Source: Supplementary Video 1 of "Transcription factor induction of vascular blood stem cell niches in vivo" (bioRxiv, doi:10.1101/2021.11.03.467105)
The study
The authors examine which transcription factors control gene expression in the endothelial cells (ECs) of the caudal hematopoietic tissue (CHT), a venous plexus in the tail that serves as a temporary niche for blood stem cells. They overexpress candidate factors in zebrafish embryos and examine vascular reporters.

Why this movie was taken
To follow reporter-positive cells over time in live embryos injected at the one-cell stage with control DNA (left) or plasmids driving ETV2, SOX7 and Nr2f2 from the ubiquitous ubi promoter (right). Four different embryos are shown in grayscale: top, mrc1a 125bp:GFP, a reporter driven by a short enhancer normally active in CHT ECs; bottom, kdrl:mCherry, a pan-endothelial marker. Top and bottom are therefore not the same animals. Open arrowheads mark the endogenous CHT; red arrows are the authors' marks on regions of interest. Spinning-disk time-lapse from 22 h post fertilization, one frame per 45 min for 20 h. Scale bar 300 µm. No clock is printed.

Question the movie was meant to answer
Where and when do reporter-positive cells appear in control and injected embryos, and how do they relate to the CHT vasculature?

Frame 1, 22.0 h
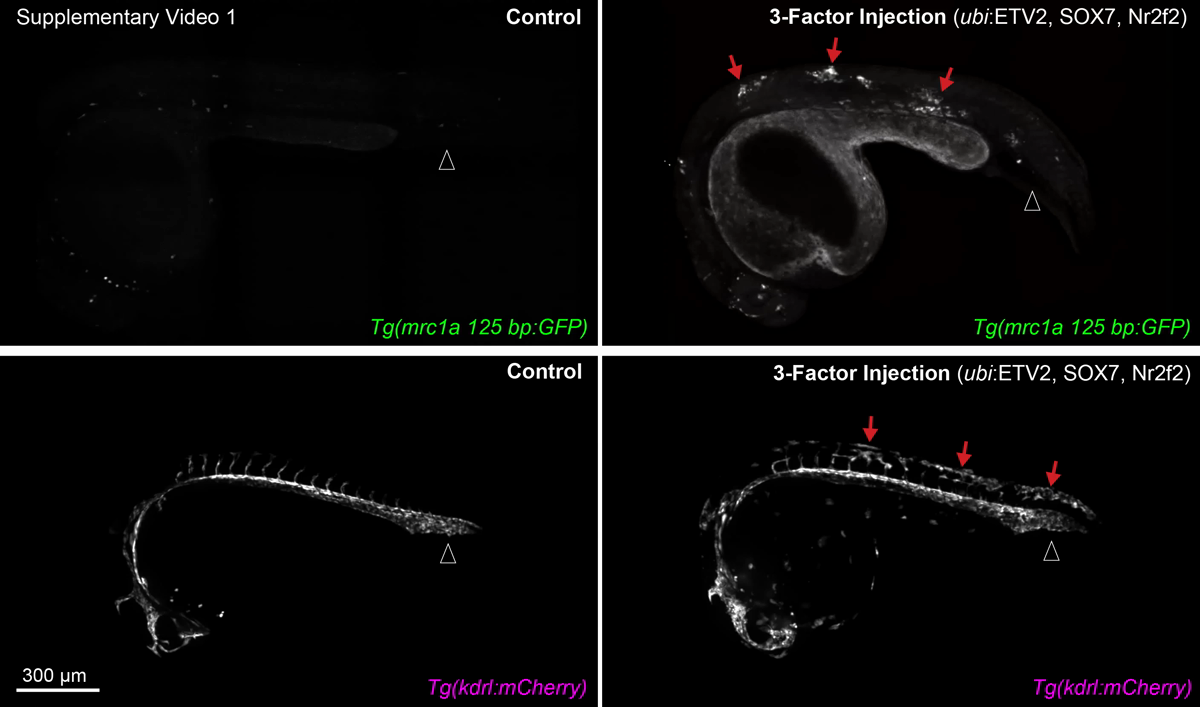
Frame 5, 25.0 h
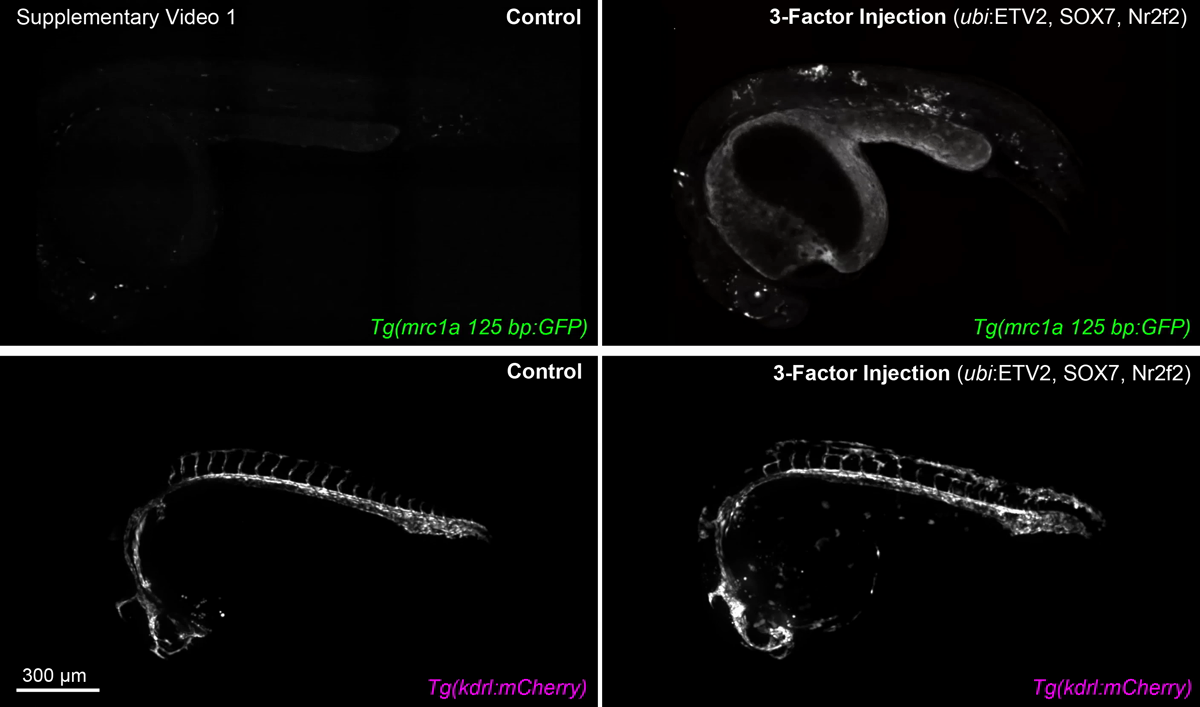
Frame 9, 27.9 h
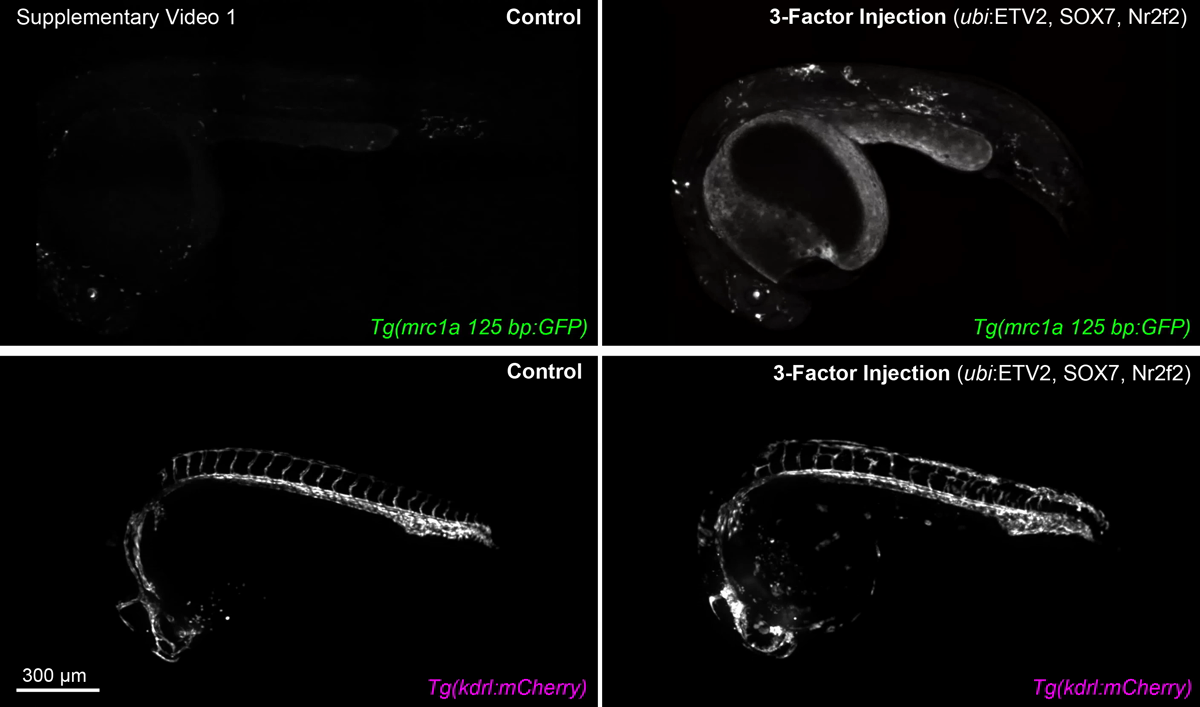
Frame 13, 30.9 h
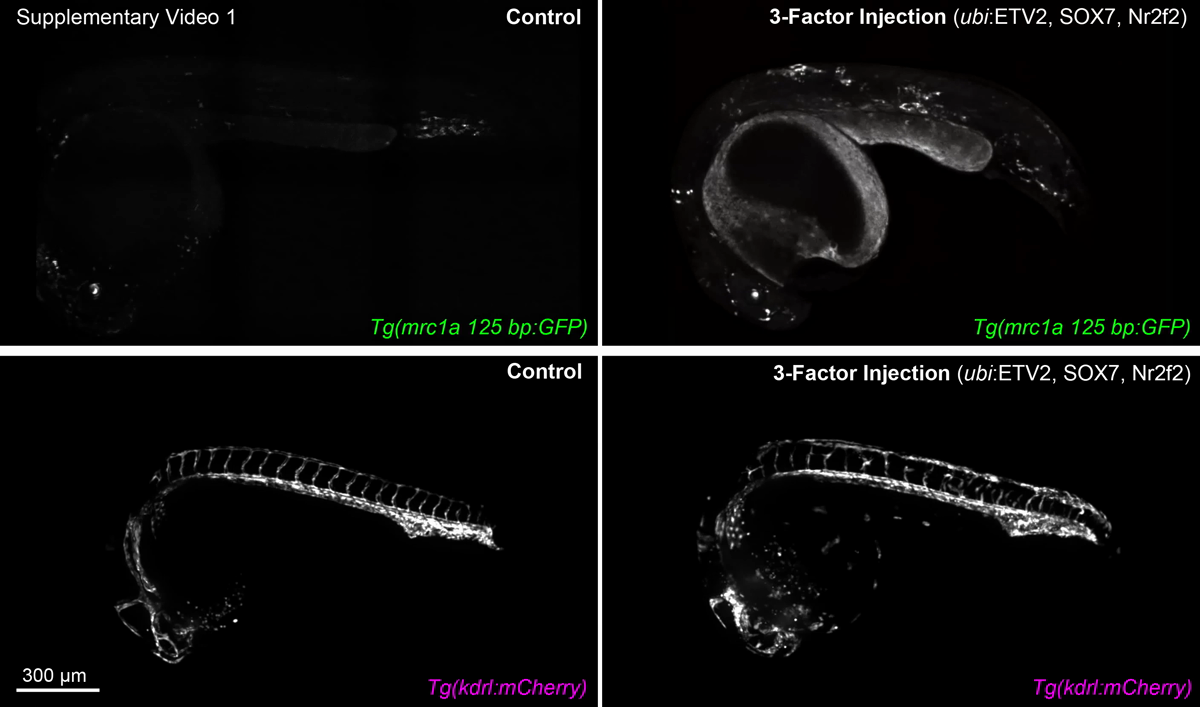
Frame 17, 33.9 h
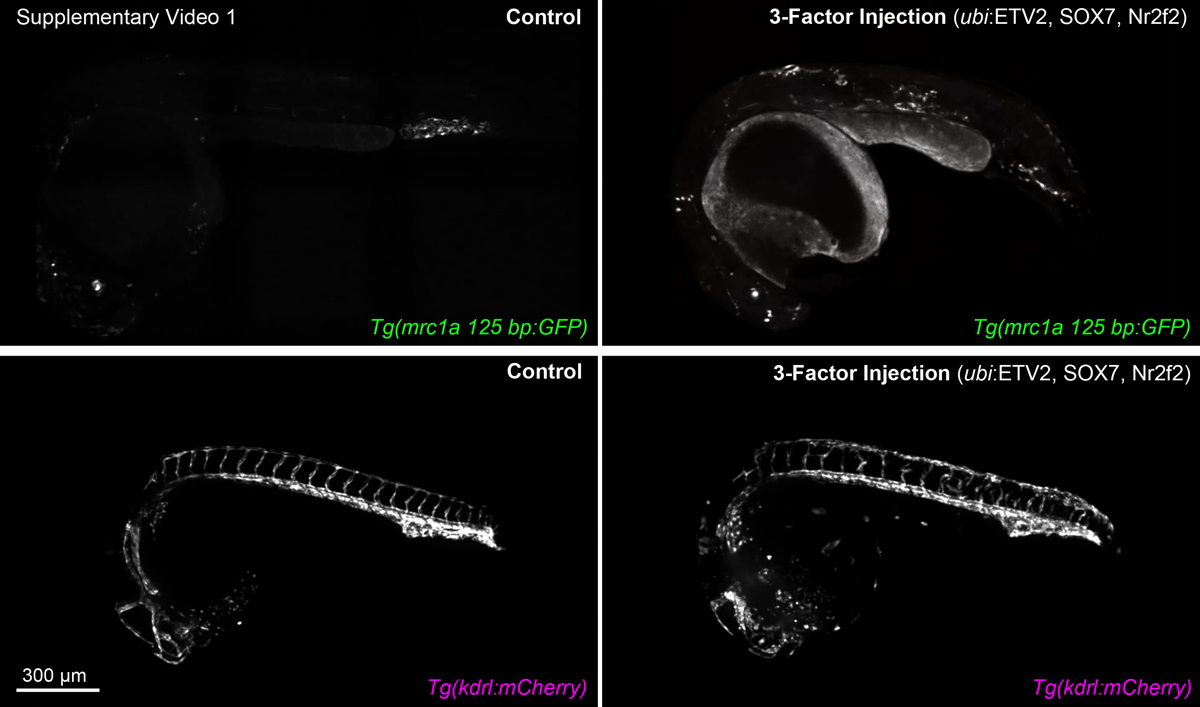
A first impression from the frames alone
Ectopic clusters have different fates: elongating cells keep the reporter, while compact or fragmenting ones lose it. The headmost cluster is nearly gone by 30.9 h. The bright dorsal clump draws into thin strands that remain positive at 42 h, while the neighbouring clump and the group above the yolk extension break up and dim after about 34 h. In the same embryo and channel, CHT strands and the yolk surface brighten, so general bleaching or a display change cannot explain the losses. I infer either that joining an endothelial structure stabilizes the program, or that only cells with continuing factor expression both elongate and stay positive. Because GFP is usually long-lived, fast loss of a whole cluster suggests cell death, extrusion or movement out of focus as well as silencing.

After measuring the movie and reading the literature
Some forced-vessel cell clusters fade, others persist
In one fish embryo given blood-vessel-inducing factors, two of five misplaced glowing cell clusters drew out into strands and kept most of their glow while three broke up and faded, much as reported in 2013 for a related zebrafish experiment, and nothing in the movies shows that joining a vessel is what preserves the glow.

When vessel-specifying factors are forced on in scattered cells of a zebrafish embryo, not every group that lights up lasts. In the one injected mrc1a:GFP embryo, I followed five ectopic trunk clusters. Two of five form strands and keep 77% and 90% of their early signal; three of five break into puncta and end at about 3%, 35% and 13% of start or peak. The first reader's list needs two corrections: the headmost cluster is at 29% at 30.9 h and below 10% one frame later, and the group above the yolk extension is two groups, of which the lower survives and carries the authors' final arrow. The CHT brightens almost tenfold in the same images, so general bleaching is not the cause. Local focus loss may contribute to one shared step at frames 19-20. Measured shape does not separate the fates cleanly: the lower group was most elongated at the start.

Why the fates differ is untested. There is no label for the plasmids, death or lineage, and no z-stack. The idea that joining a structure stabilises the program has mixed single-cell evidence. In Video 6 one cell lengthens along a vessel and keeps its GFP (465,932 at the start, 605,099 at the end). In Video 3 one cell becomes T-shaped along kdrl+ vessels and dims to 40% of its starting GFP with its detached bead masked, yet stays positive; mCherry in the same mask is steady (53 to 57). A spindle in that movie beads and fades, and a compact cell stays saturated. Skin cells and neurons that never change shape are still GFP+ at 60 hpf in Extended Data Fig. 8b, which also speaks against a strict shape rule.

The most ordinary account is that a minority of cells convert while others die or lose expression. Video 5, where the authors caption a cell that 'dies or fragments', supports death for one cell; for the main movie it is inference.

The preprint says cell types behave differently, but neither its text as read nor Figs 3-4 and Extended Data Figs 6-10 report reporter loss in Video 1. The main result is in print: after an Etv2 pulse, 11 of 88 reporter-positive muscle cells joined functional vessels, and those that kept their shape seemed to fade or disappear, by reversion or death (PMC3708712). What is left is the same pattern with a three-factor pool and a niche-type reporter, plus a weak hint, from one cell, that niche-type expression can decline while the pan-endothelial marker holds.

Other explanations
1. Continuing factor dose sets both shape and reporter: about 35% as main cause. Fits mosaic injection (Fig. 3a). Untested. Against a simple form: repeated Etv2 induction blocked conversion in PMC3708712.
2. Assembly or junctions stabilise the program: about 15%. For: 2 of 2 strand-forming clusters kept GFP, and the Video 6 cell. Against: the Video 3 T-cell dims to 40%, a Video 3 spindle fades, a compact cell persists.
3. Starting cell type: about 35%. Paper: muscle-like cells change shape, skin and neurons do not, but that persisting, unchanged skin and neurons stay GFP+ at 60 hpf (Extended Data Fig. 8b) also speaks against 'no shape change means loss'. Ventral dispersal of the headmost cells would also suit neural-crest-like cells (inference, about 10%).
4. Movement out of focus or to another depth as main cause: about 15%; not excludable in the flat images.
5. General bleaching or display change: excluded by the CHT rise.

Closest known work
PMC3708712 (opened, passages). Same: forced vessel factor in zebrafish, endothelial reporter followed live; 11 of 88 reporter-positive muscle cells joined functional vessels; 'Cells that induced kdrl:GFP but that did not change morphological shape seemed to fade out over time or disappear, suggesting that they either switch back to the muscle fate or die'; some shape-changing cells then appeared to undergo apoptosis. Differs: Etv2 alone, heat-shock pulse, kdrl:GFP, muscle label at single-cell level. Left as new: only the same pattern with the three-factor pool and a CHT-type enhancer reporter.
PMC12069884 (not opened; abstract): variable success and cell death of reprogrammed cells in vivo after nuclear transfer; a general parallel.
Other hits were not opened.

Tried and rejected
My first draft said the Video 3 cell's mCherry rose (264,189 -> 475,776) and its GFP fell to 28% of peak. Re-measured, the rise comes from neighbouring vessel and part of the fall is a detached bead; the claim that the assembly idea 'fails' was withdrawn. The bead mask itself is rough (no-bead values dip at frames 9-12, then recover). In Video 3, GFP in an axial-vessel window also falls 238,271 -> 64,049 while the yolk brightens, but cells may leave that window and it may be normal shutdown; not used. Bleaching, rescaling and drift as sole causes were rejected. Wide head windows were contaminated early; the fixed far-left and mid-trunk windows and the CHT value at frame 1 (printed arrowhead) were not used. Puncta in the injected kdrl:mCherry embryo cannot be matched to the GFP embryo.

